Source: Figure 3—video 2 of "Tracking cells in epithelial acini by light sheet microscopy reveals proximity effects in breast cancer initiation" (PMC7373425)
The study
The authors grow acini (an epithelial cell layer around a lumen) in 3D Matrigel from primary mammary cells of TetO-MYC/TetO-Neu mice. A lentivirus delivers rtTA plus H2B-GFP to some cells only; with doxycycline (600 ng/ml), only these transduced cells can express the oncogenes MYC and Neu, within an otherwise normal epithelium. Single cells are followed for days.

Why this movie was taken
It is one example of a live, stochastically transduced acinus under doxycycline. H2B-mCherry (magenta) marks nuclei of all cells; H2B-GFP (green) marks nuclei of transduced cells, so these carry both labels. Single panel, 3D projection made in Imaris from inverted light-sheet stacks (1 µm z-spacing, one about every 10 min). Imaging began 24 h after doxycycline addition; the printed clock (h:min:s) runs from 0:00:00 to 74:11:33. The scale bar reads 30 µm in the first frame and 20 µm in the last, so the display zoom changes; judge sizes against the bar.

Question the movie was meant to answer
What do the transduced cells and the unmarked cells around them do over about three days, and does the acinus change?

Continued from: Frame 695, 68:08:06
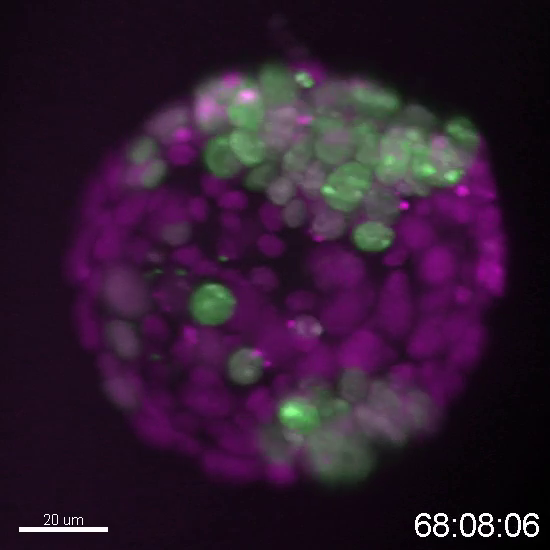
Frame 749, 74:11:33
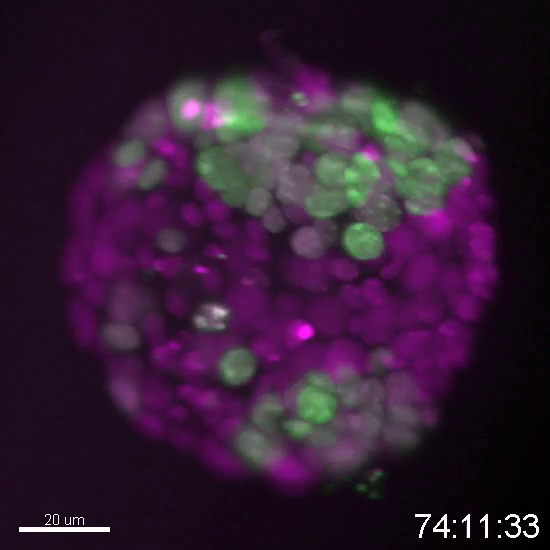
The bright clone has almost died out, with just one intact nucleus left. Its largest remaining cell keeps a smooth nucleus until 71:56, then by 72:13 is replaced by intensely GFP-positive masses and scattered bodies. By 73:20 only a pale, speckled remnant remains, a course typical of apoptosis. In the small bodies the GFP-to-mCherry ratio falls from about 1 to 0.4 within half an hour and to a quarter within an hour, supporting acidic digestion, probably inside neighbours. Near the earlier faded corpse an mCherry-only nucleus does the opposite: it shrinks and brightens steadily from about 70:40 to the end. Quenching cannot raise mCherry, so this is probably an unmarked cell condensing as it dies.

The mutant patch fares better. At 70:14 two compact, double-labelled masses lie about 7 µm apart, following a clumpy nucleus; by 71:05 they have gone without obvious debris, so late mitosis is likelier than death. The second cluster also divides, a large clumpy nucleus at 68:16 giving two by 68:50. A bright fragmented body at its outer edge at 71:05 is accompanied by granules outside the wall that last to the end, suggesting basal shedding.

After three days the mutant patch covers about three times its starting area but less than at its peak near 47 h. The acinus, now about 95 µm wide, is hardly larger than at the start, its unmarked wall remains coherent, and no living escape is established.

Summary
This hollow epithelium mixes normal cells with transduced cells able to express MYC and Neu under doxycycline. At 0:00:00 one transduced cell was already in telophase; its daughters re-formed nuclei by 0:22:34, divided at about 11:00 and, after four more divisions between 18:50 and 20:06, made eight relatives. The last two daughters died together by 21:30. Further divisions were offset by deaths, several of them within hours of mitosis or on mitotic entry, so this bright clone fell to about five intact nuclei at 41:30 and one at 74:11, leaving fragments that probably ended inside neighbours.

The mutant patch, initially six visible nuclei, divided from the first hours and roughly quadrupled its projected area, from about 450 to 1,900 µm² by 47 h. It then slipped to about 1,400 µm² although division continued. A second, looser group also expanded. One division aimed across the wall put a daughter outside for under an hour before it returned; other bodies outside were probably dying cells shed basally, and no lasting living escape was established. The unmarked wall stayed orderly. The acinus widened from about 92 to 109 µm by 14 h, then narrowed to about 95 µm. MYC driving cycle entry and sensitising cells to death would fit, but neither oncogene was measured.

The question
Partly. Transduced cells divide, stay mostly local and often die, with outcomes differing between groups: compare 0:00:00, 20:22:47, 41:30:38 and 74:11:33. The bright clone's boom and collapse is clearest; the other groups' growth is clear, but the patch stops expanding after about two days, and overlap prevents exact counts. Unmarked cells show no comparable expansion and keep a coherent layer, but their divisions and deaths are hard to follow in projection; at least one probably dies near the end. The acinus becomes a mosaic with mutant territories, with little net change in width; lumen filling cannot be judged. Two sibling acini differ: in one, followed for 74 h, transduced nuclei hardly multiply and some swell, and in the other many mCherry-only bodies and a diffuse signal in the interior build up by 48 h. So this acinus is one outcome among several. Without oncogene measurements or matched untreated controls, these fates cannot be attributed to MYC/Neu, nor light damage excluded.

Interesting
1. Deaths in the bright clone cluster around mitosis: two sisters die about an hour after birth, two others 1.5 and 6 h after theirs, and a ragged, mitosis-like nucleus fragments within 17 minutes. The patch, which began with several mutant neighbours and lower GFP, persisted. Faulty division under high oncogene dose, or lack of mutant neighbours, might explain the contrast. Confidence is high for the sequence, low for the cause. Spindle and DNA-damage reporters, MYC/Neu staining and many tracked clones would separate these.

2. Fragments of dying transduced cells lost GFP while keeping mCherry within about half an hour, so many mCherry-only specks are probably corpses in acidic compartments of neighbours, as lysosomal acid quenches GFP but not mCherry (PMC6961211). Confidence is moderate to high for the specks. It does not explain an mCherry-only nucleus that condensed and brightened near the end, probably a dying unmarked cell. Membrane and lysosome labels, a caspase reporter and blocked acidification would test this.

3. Mutant nuclei multiplied while the acinus first widened and then narrowed. Lumen fluid changes, tighter packing or cell loss could explain this. Confidence is high that lasting widening is absent, low for the mechanism. Membrane and apical labels with 3D lumen-volume measurements would distinguish them.

